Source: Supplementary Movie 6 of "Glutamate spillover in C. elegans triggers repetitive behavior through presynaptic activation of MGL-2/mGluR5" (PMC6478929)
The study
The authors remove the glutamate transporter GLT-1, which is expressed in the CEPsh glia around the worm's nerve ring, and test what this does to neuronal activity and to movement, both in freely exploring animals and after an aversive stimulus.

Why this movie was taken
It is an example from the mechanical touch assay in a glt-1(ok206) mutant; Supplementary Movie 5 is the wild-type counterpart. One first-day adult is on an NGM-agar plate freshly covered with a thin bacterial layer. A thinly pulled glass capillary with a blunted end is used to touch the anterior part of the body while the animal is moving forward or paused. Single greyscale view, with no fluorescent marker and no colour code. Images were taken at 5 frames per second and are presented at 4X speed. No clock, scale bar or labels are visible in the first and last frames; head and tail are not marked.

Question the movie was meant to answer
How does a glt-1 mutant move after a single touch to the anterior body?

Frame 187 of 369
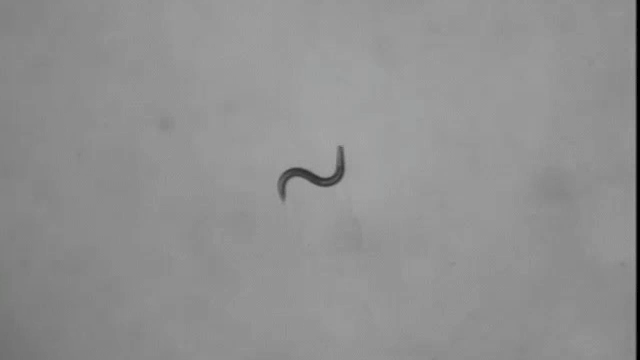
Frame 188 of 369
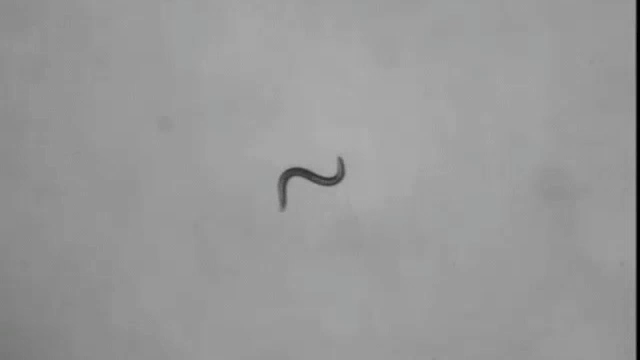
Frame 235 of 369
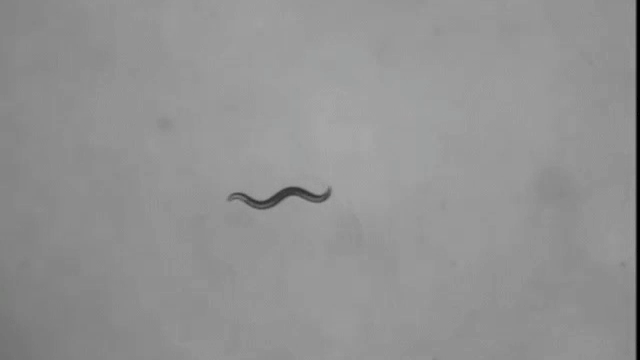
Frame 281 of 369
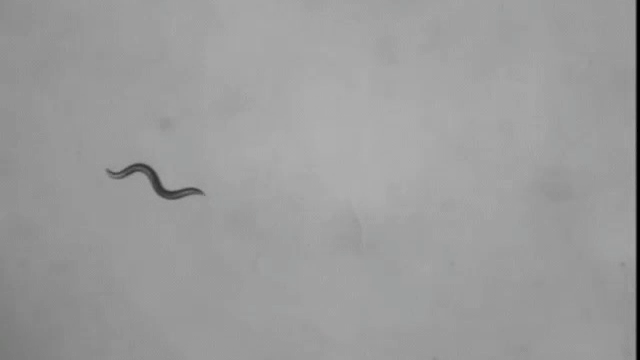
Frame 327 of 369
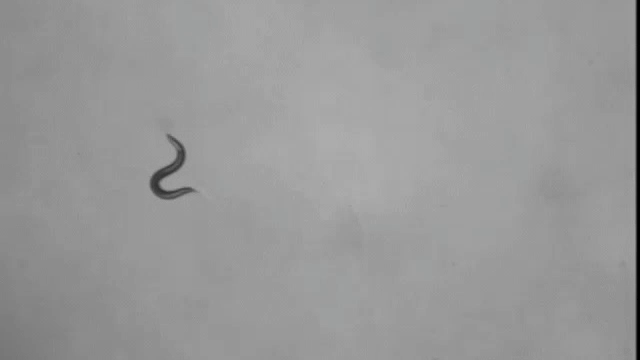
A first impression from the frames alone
Spontaneous reversals come in pairs, and only the second of each pair leads to a sharp turn. Seen: with no glass in view, the mutant backs about a quarter of a body length (187-192), runs forward briefly, backs again (207-214), then folds into a deep turn. The sequence repeats at 288-295 and 302-312 with a turn at 311-327. In the first pair the head swings into a deep bend after reversal one (frame 200), yet the worm crawls off and backs again before the full turn. Inference: reversal one may be an aborted reorientation and reversal two its retry. AVA may be re-excited before it decays, or the head turning motor neurons may miss threshold the first time. The background predicts more reversals but not this repeated double-then-turn structure.

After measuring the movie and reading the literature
Paired worm reversals: real here, not a rule
A worm lacking a glutamate transporter backs up four times in two close pairs, with the deeper bend after the second of each pair, but among other mutant worms the pattern "no turn, then turn" made up only 7 of 28 close pairs, so it is not shown to be a rule.

Two tests this claim needs could not be made: turning by reversal order in many touched glt-1 worms on food, and calcium imaging through a pair. What follows rests on one animal plus off-food movies.

After touch, this glt-1 mutant retreats, leaves the view, is recentred, crawls forward, and then backs up four visible times without contact: 0.24, 0.22, 0.27 and 0.39 body lengths at frames 187-192, 208-214, 288-295 and 302-312. The plate is still and duplicated frames are a playback effect. The two close pairs are real.

"Only the second leads to a sharp turn" depends on the measure. Head bending is deeper after the second reversal in 2 of 2 pairs (104 then 135, 140 then 151 degrees), and the bend after R1 is no deeper than ordinary crawling. By heading, however, only 1 of 2 first reversals fails: R1 is followed by 88 degrees of turning (68 net), against 87 (about 90 net) after R4. R3's deep bend is cut off by R4 and points to the other side from the final turn. The pairs are not one sequence repeated.

The authors' colour-labelled movies let the rule be tested. In close pairs (up to 8 s forward) glt-1 worms gave turn-turn 7, none-turn 4, none-none 2, turn-none 1; glia-ablated worms gave 7, 3, 1 and 3. So none-then-turn is 7 of 28, and first and second reversals did not differ in glt-1 (8/14 v 11/14, p=0.42). Counts against me: at gaps matching this movie (up to 3 s), none-then-turn is 2 of 4 in each movie, with no turn-then-none (p=0.125 pooled, hand calculation). My reading also finds only half the published reversal rate.

The ordinary explanation is the likeliest, not proven. The paper reports that glt-1 loss makes reversals come in bouts (Fig 3), and the movie's legend points out multiple reversals. Its peer-review file shows about 0.13 reversals per second on food, near the 0.135 here, and no effect of glt-1 on the omega fraction. That longer reversals turn more often is established, though R2 was no longer than R1 and still turned more.

Neither AVA re-excitation nor turning neurons missing threshold was tested. A simpler possibility is that turning suppresses new reversals, so unturned ones repeat sooner: 3/29 v 1/52 within 3 s, p=0.13, 0.26 pooled, and reversed at 8 s. I score it low.

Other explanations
(1) Turns suppress new reversals, so unturned reversals are more often followed quickly by another, about 15%; it can coexist with the best explanation. For: turning neurons suppress evoked reversals and AVA drive aborts turns (PMC10617738); re-reversal within 3 s is 3/29 after no turn v 1/52 after a turn (glt-1). Against: p=0.13; pooled 5/62 v 3/100, p=0.26; reversed direction at 8 s, 10/57 v 18/85, p=0.67.

(2) Aborted reorientation plus retry (the reader's inference), about 15%. For: R3's deep bend was cut short by R4 with no net turn; deeper bend after the second reversal in 2 of 2 pairs; the 3 s counts above; with gaps counted from reversal end, first 0/3 and later 2/3 at 5 s, and 2/7 v 15/21 at 15 s, p=0.08 (this timing is biased against turned firsts). Against: R1 was followed by 68-88 deg of turning; R3 and R4 bends are on opposite sides; turn-then-turn is 14 of 28 close pairs.

(3) Chance grouping of four events: the specific short-long-short pattern p=0.02 post hoc, a looser version 0.14. Not excluded for this one movie.

(4) Drift, duplicates or stage movement: excluded for 182-350.

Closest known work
Nearest: PMC6478929 (the source, opened): same repetitive short reversals and overall turn fractions. What is left as new is only turn probability by position in a bout, which my counts do not establish.
PMC8570696 (opened, passages): pure reversals v reversal-omega; long reversals turn more often; no pair order in the passages read.
PMC7338056 (opened, passages): reversal-to-forward v reversal-to-turn as competing transitions, turn rate rising with time; single evoked reversals.
PMC3614513 (opened, passages): omega likelihood rises with touch-evoked reversal length; short reversals give shallow bends.
PMC10617738 (opened, passages): turning suppresses evoked reversals; AVA drive aborts turns; optogenetic, not glt-1.

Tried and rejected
Centroid motion was replaced by signed midline motion. Velocities at 147-154 are recentring and were not used. Timing gaps from reversal end is biased, because a turn takes seconds; retiming from turn end changed the glt-1 first-turn count at short gaps from 0/3 (5 s) to 1/4 (3 s) or 7/10 (5 s), so the result depends on the cutoff.

The colour reading gives a glt-1 turn fraction of 0.67, near the authors' about 70%, but a rate of 0.020/s, half the about 0.04/s they plot; it probably misses brief reversals, which are the ones most relevant here. Wild type gave 17/17 turned.

Not run: midline tracking of Movie 5; hand check of labels. Movies 7 and 8 not opened (paralysed animals cannot show turns).

